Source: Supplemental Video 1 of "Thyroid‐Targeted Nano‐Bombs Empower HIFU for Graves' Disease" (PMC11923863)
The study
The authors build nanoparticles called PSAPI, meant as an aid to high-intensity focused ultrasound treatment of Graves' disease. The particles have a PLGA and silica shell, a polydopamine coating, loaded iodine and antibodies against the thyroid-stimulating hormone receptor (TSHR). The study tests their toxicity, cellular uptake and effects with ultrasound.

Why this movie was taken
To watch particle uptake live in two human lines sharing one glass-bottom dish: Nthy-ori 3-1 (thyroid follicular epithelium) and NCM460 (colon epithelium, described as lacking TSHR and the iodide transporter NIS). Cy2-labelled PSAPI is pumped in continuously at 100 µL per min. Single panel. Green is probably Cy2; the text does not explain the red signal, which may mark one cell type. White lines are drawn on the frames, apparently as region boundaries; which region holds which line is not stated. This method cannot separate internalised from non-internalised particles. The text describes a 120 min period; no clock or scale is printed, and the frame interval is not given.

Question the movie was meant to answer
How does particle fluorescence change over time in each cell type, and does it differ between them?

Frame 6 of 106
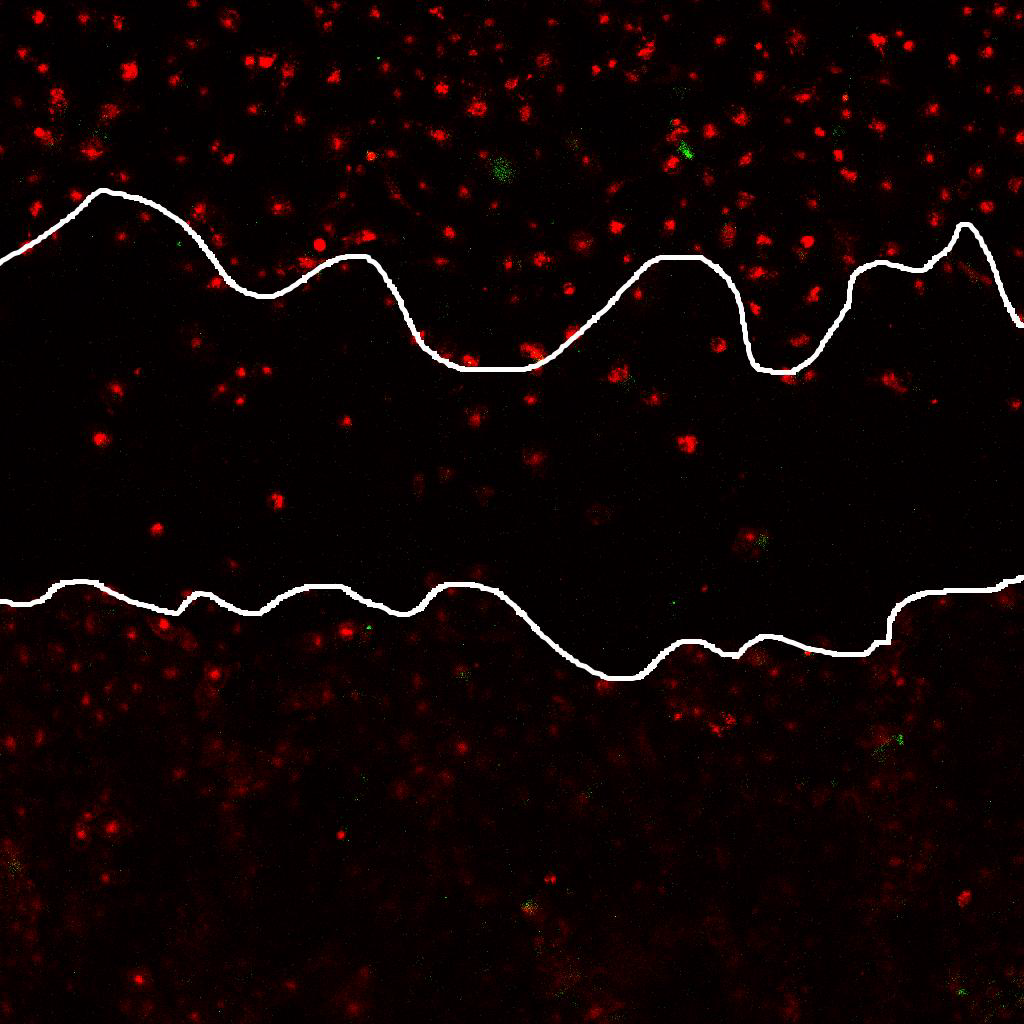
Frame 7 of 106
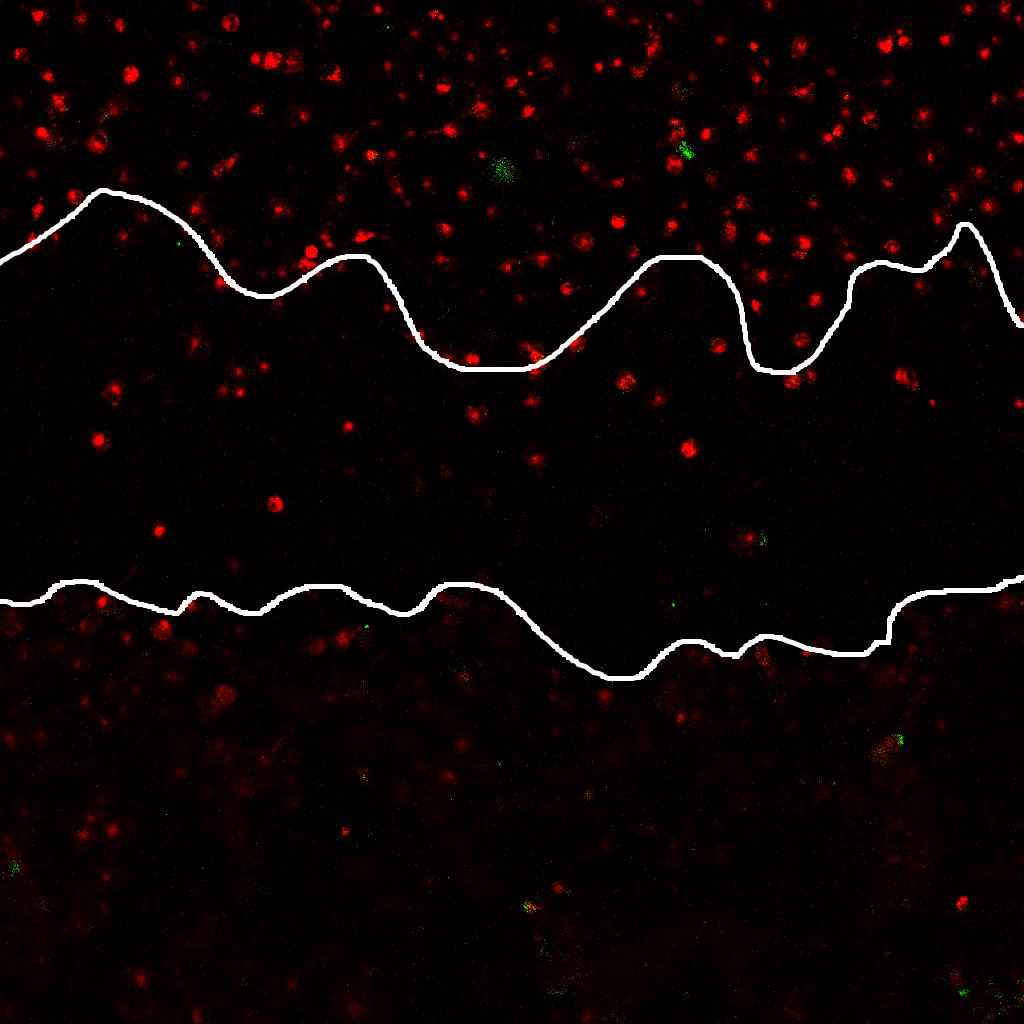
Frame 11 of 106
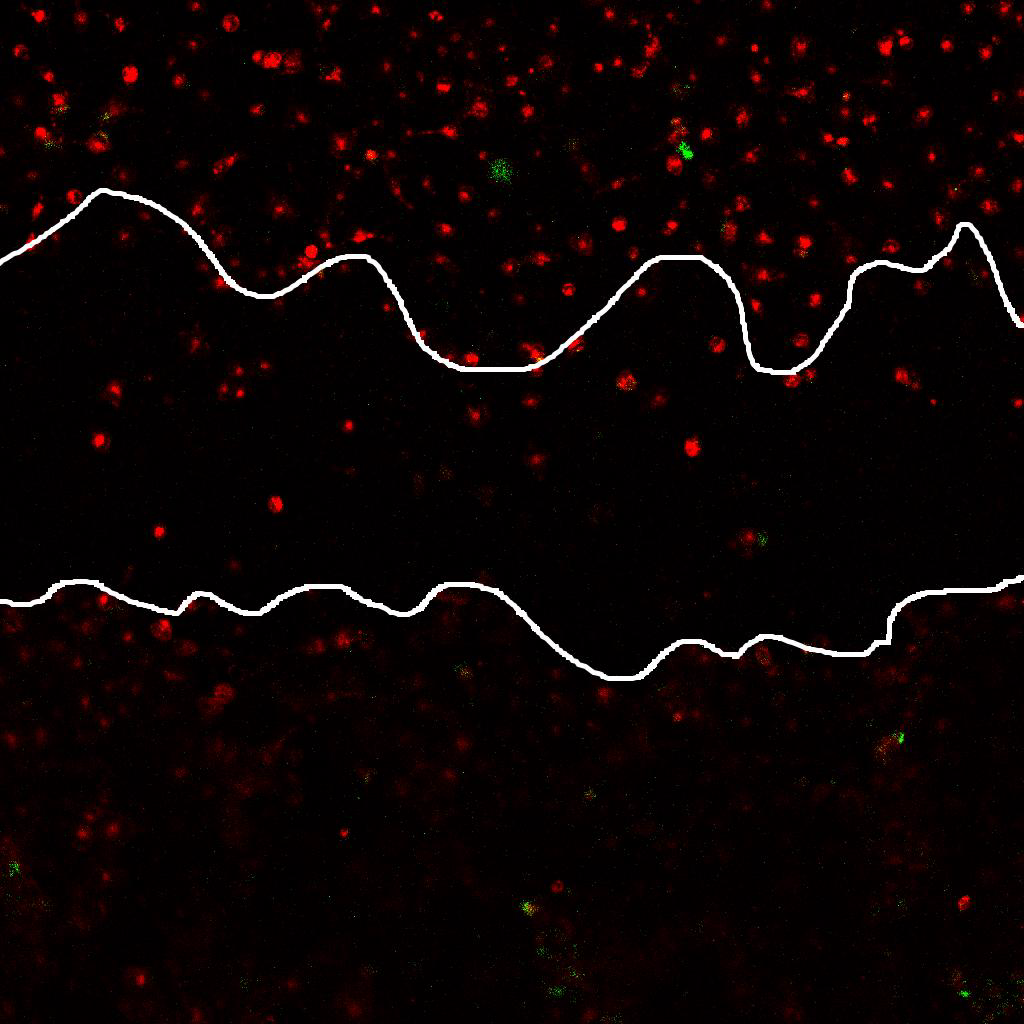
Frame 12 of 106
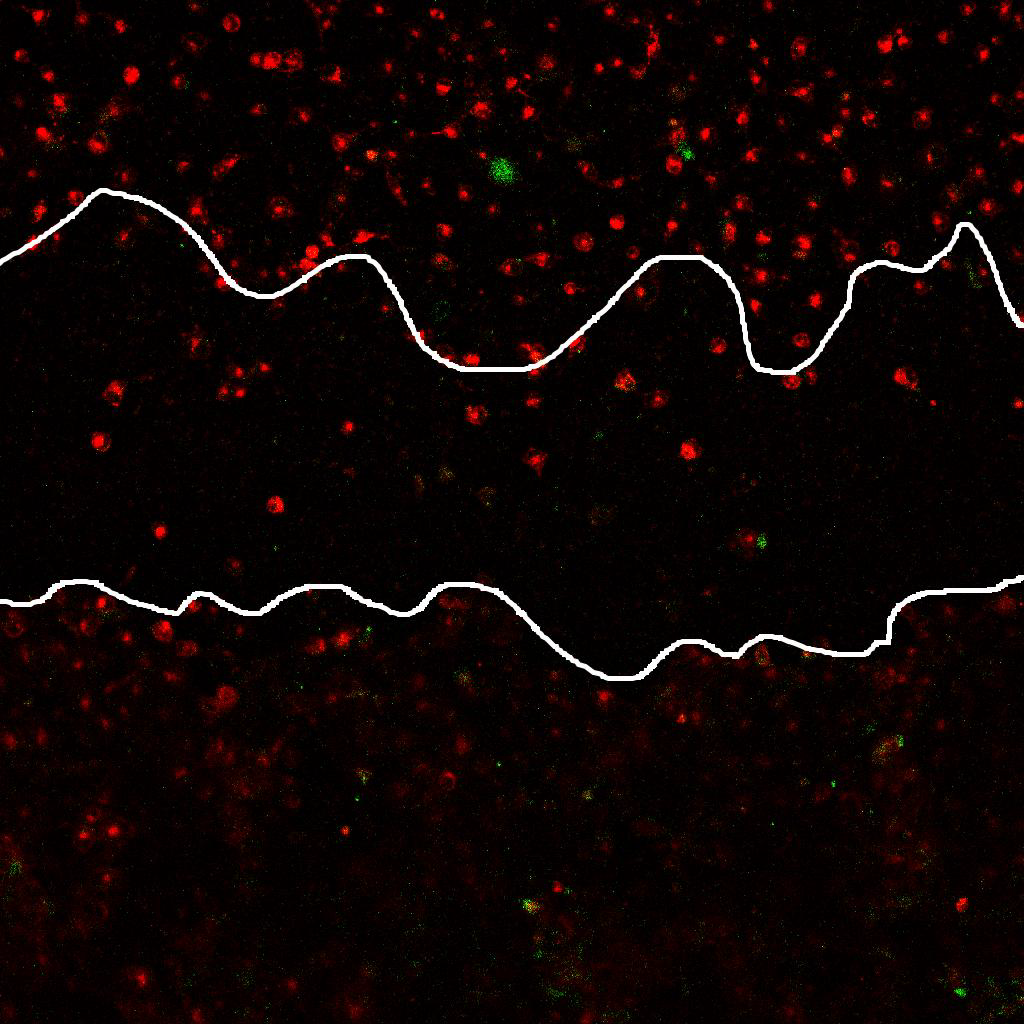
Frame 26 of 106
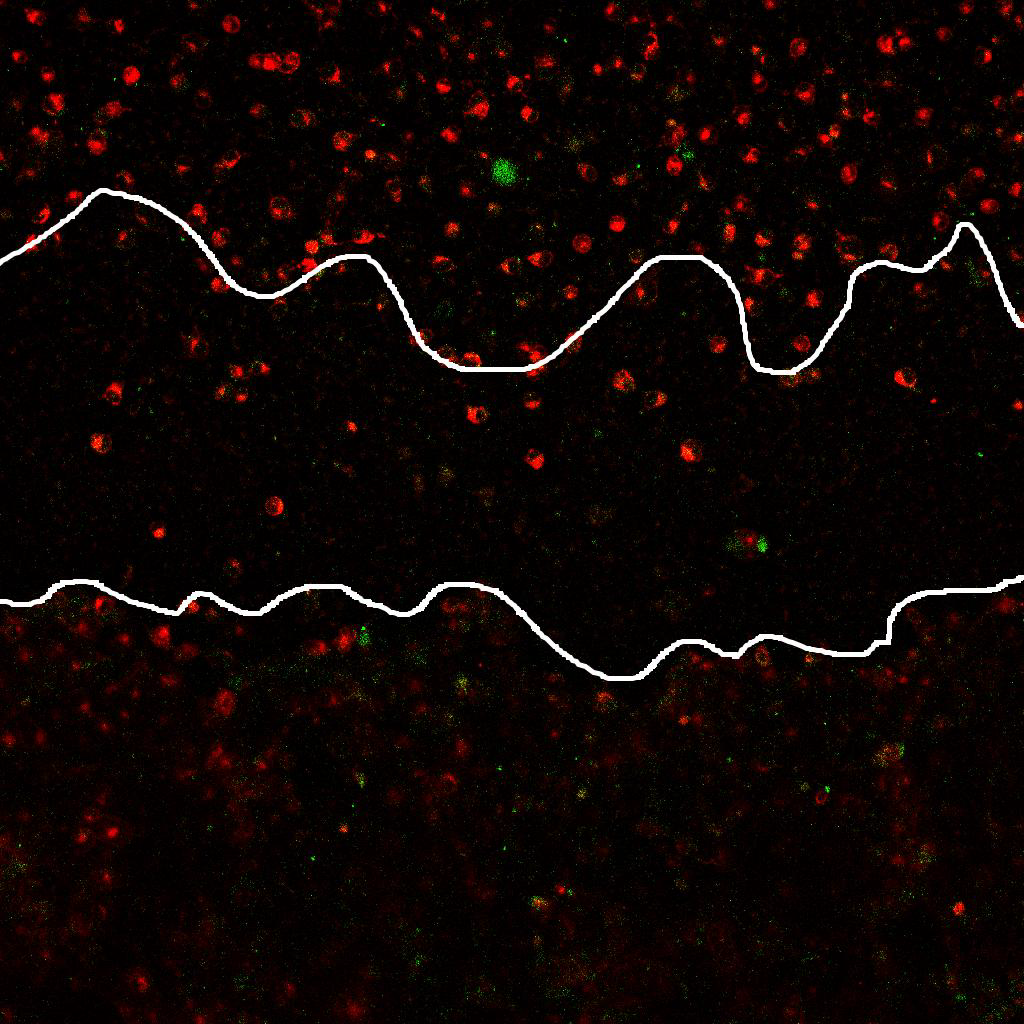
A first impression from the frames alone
One body appears to exchange its second label for Cy2. Seen: at frame 6 this body carries the second label with a small Cy2 spot beside it. By about frame 19 Cy2 lies on both sides, by frames 31–40 it covers much of a widened body, and from about frame 43 Cy2 dominates, with only specks of the second label left. Nearby strays keep their second label. Inference: a dying cell may lose its dye while a leaky membrane admits particles, or particles may spread from one contact over the surface and inward. If so, some very bright Cy2 bodies report cell damage rather than targeted uptake. The body leaving focus in one channel is a rival.

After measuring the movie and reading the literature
One stray cell fades while gaining particle dye
In one stray cell (1 of 27 bright cells in the gap) the WGA stain spot loses about three quarters of its brightness while Cy2 particle dye builds up around it, but slow focus change can still explain this and no test for cell death was made.

The tests that would settle the cause, a z-stack, a membrane-integrity dye and a free-Cy2 control, were not done in this dish. What follows is one body.

It is a stray between colon cells (top) and thyroid cells (bottom). Red is the lectin WGA, a stain for cell-surface sugars; a frame is one minute. It starts with a bright WGA core and weaker lobes. A compact Cy2 deposit appears on its right at frame 6. By frames 15-19 Cy2 fills a lobe on the far side, and the middle follows at about 32-36. Averaged late images show Cy2 ringing the fading core. This order does not suit spread from one contact.

The core falls from 162 to 43, keeping 0.19-0.28 of early red depending on bleed correction. It is the only 1 of 27 bright gap bodies below half. Over the field, 5 of 169 bright bodies fall that far, one of them a masking error, and 3 of 169 also end high in Cy2. Bleaching is excluded, since the median body keeps about 0.9.

The first reading needs correction. The switch near frame 40 coincides with a field-wide fall in dim red, so part of it is an imaging step. The late red specks are mostly green leakage. The lobe that turned green never held much red, so one label does not replace the other in place. Across 295 blobs red loss and Cy2 gain show no useful relation.

A damaged cell is the leading explanation, at only about 35%. The core dims without broadening until late while the nearby Cy2 spot stays compact, which argues against simple defocus. Against it, the fade is slow, and an ordinary colon-side cell also loses half its red and opens into a ring without strong Cy2. Slow z-drift or rotation is nearly as likely (30%). Red began falling before Cy2 rose over the core, but early dips alone are common (3/27 gap, 14/120 colon).

Separately, one colon-side body fills with Cy2 at first arrival and holds 20% of colon-side Cy2 at frames 7-11, falling to 3% by the end. So a single bright body can affect early territory averages, not the final difference; whether it is dead is unknown.

Nearest opened work shows amine-reactive labels filling dead cells and dye eluting from particles. The source figures and passages viewed plot only territory averages. What is left as new is one time course.

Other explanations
1. Slow z-drift, rotation or refocusing, so that the plane leaves the red core and enters the Cy2-rich part (about 30%). For: global steps at frames 7, 12, 37-41; other cells opening into rings. Against: stable spot size 58-78 px; core does not broaden until late. Not excluded.
2. WGA redistribution in a living cell with particles binding around it (about 20%). For: gradual fade; similar red-to-green change in 2/22 bright thyroid-side bodies. Against: most bright bodies keep red (median about 0.9).
3. Two overlapping objects, cell plus Cy2 clump (about 15%). Likely for the discrete right-hand spot; less likely for the whole, as lobe and ring mostly lie within or beside the early WGA outline.
4. Display or compression alone: rejected as sole cause; explains part of the step and the late specks.
5. Photobleaching: rejected; median late/early red 0.92 colon, 0.93 gap.
6. Quenching by polydopamine particles: disfavoured; a stray with similar late Cy2 (49 against 51) keeps 0.87 of its red.
7. Spread from one contact inward: not supported; the far-left lobe brightens (frames 15-19) before the middle fills (32-36).

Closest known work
PMC12859484 (passages opened), nearest: amine-reactive labels fill non-viable Jurkat cells 20-100 times more than viable ones. Same: few damaged cells can dominate an amine-reactive label. Differs: biotin reagents, suspension cells, no particles or WGA, no time course.
PMC3188558 (passages opened): labile dye elutes from nanoparticles and spreads through whole cells. Differs: rhodamine-labelled particles, A549 cells, no surface-stain loss.
PMC3599262 (passages opened): separates adsorbed from internalised silica particles; same caveat, no dying cell followed.
PMC11858626 (abstract only): bulk dextran uptake cannot tell live from dead adherent cells.
PMC5003484 (abstract only): single-cell timing of nanoparticle-induced death by annexin/PI.
PMC11923863: source paper.
Left as new: only the time course of WGA fading with Cy2 build-up in one body.

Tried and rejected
First crop was on the wrong place. Single-frame red pixels were unreliable because of colour subsampling; averaged windows, several bleed corrections and local background were used. Red loss against Cy2 gain across 295 blobs: Spearman 0.20 (colon), 0.15 (gap), -0.14 (thyroid), so no exchange rule. Repeat search: 10 of 295 fall below 0.5 with top-quartile Cy2; two or three thyroid-side ones (718,682; 905,532; 679,463) look partly alike, but cells there move, overlap and gain Cy2 generally, and peaks were tracked up to 14 px. The lowest bright colon body (195,73) is an error of the drawn line. The dim gap body (523,598) gains Cy2 without losing red.

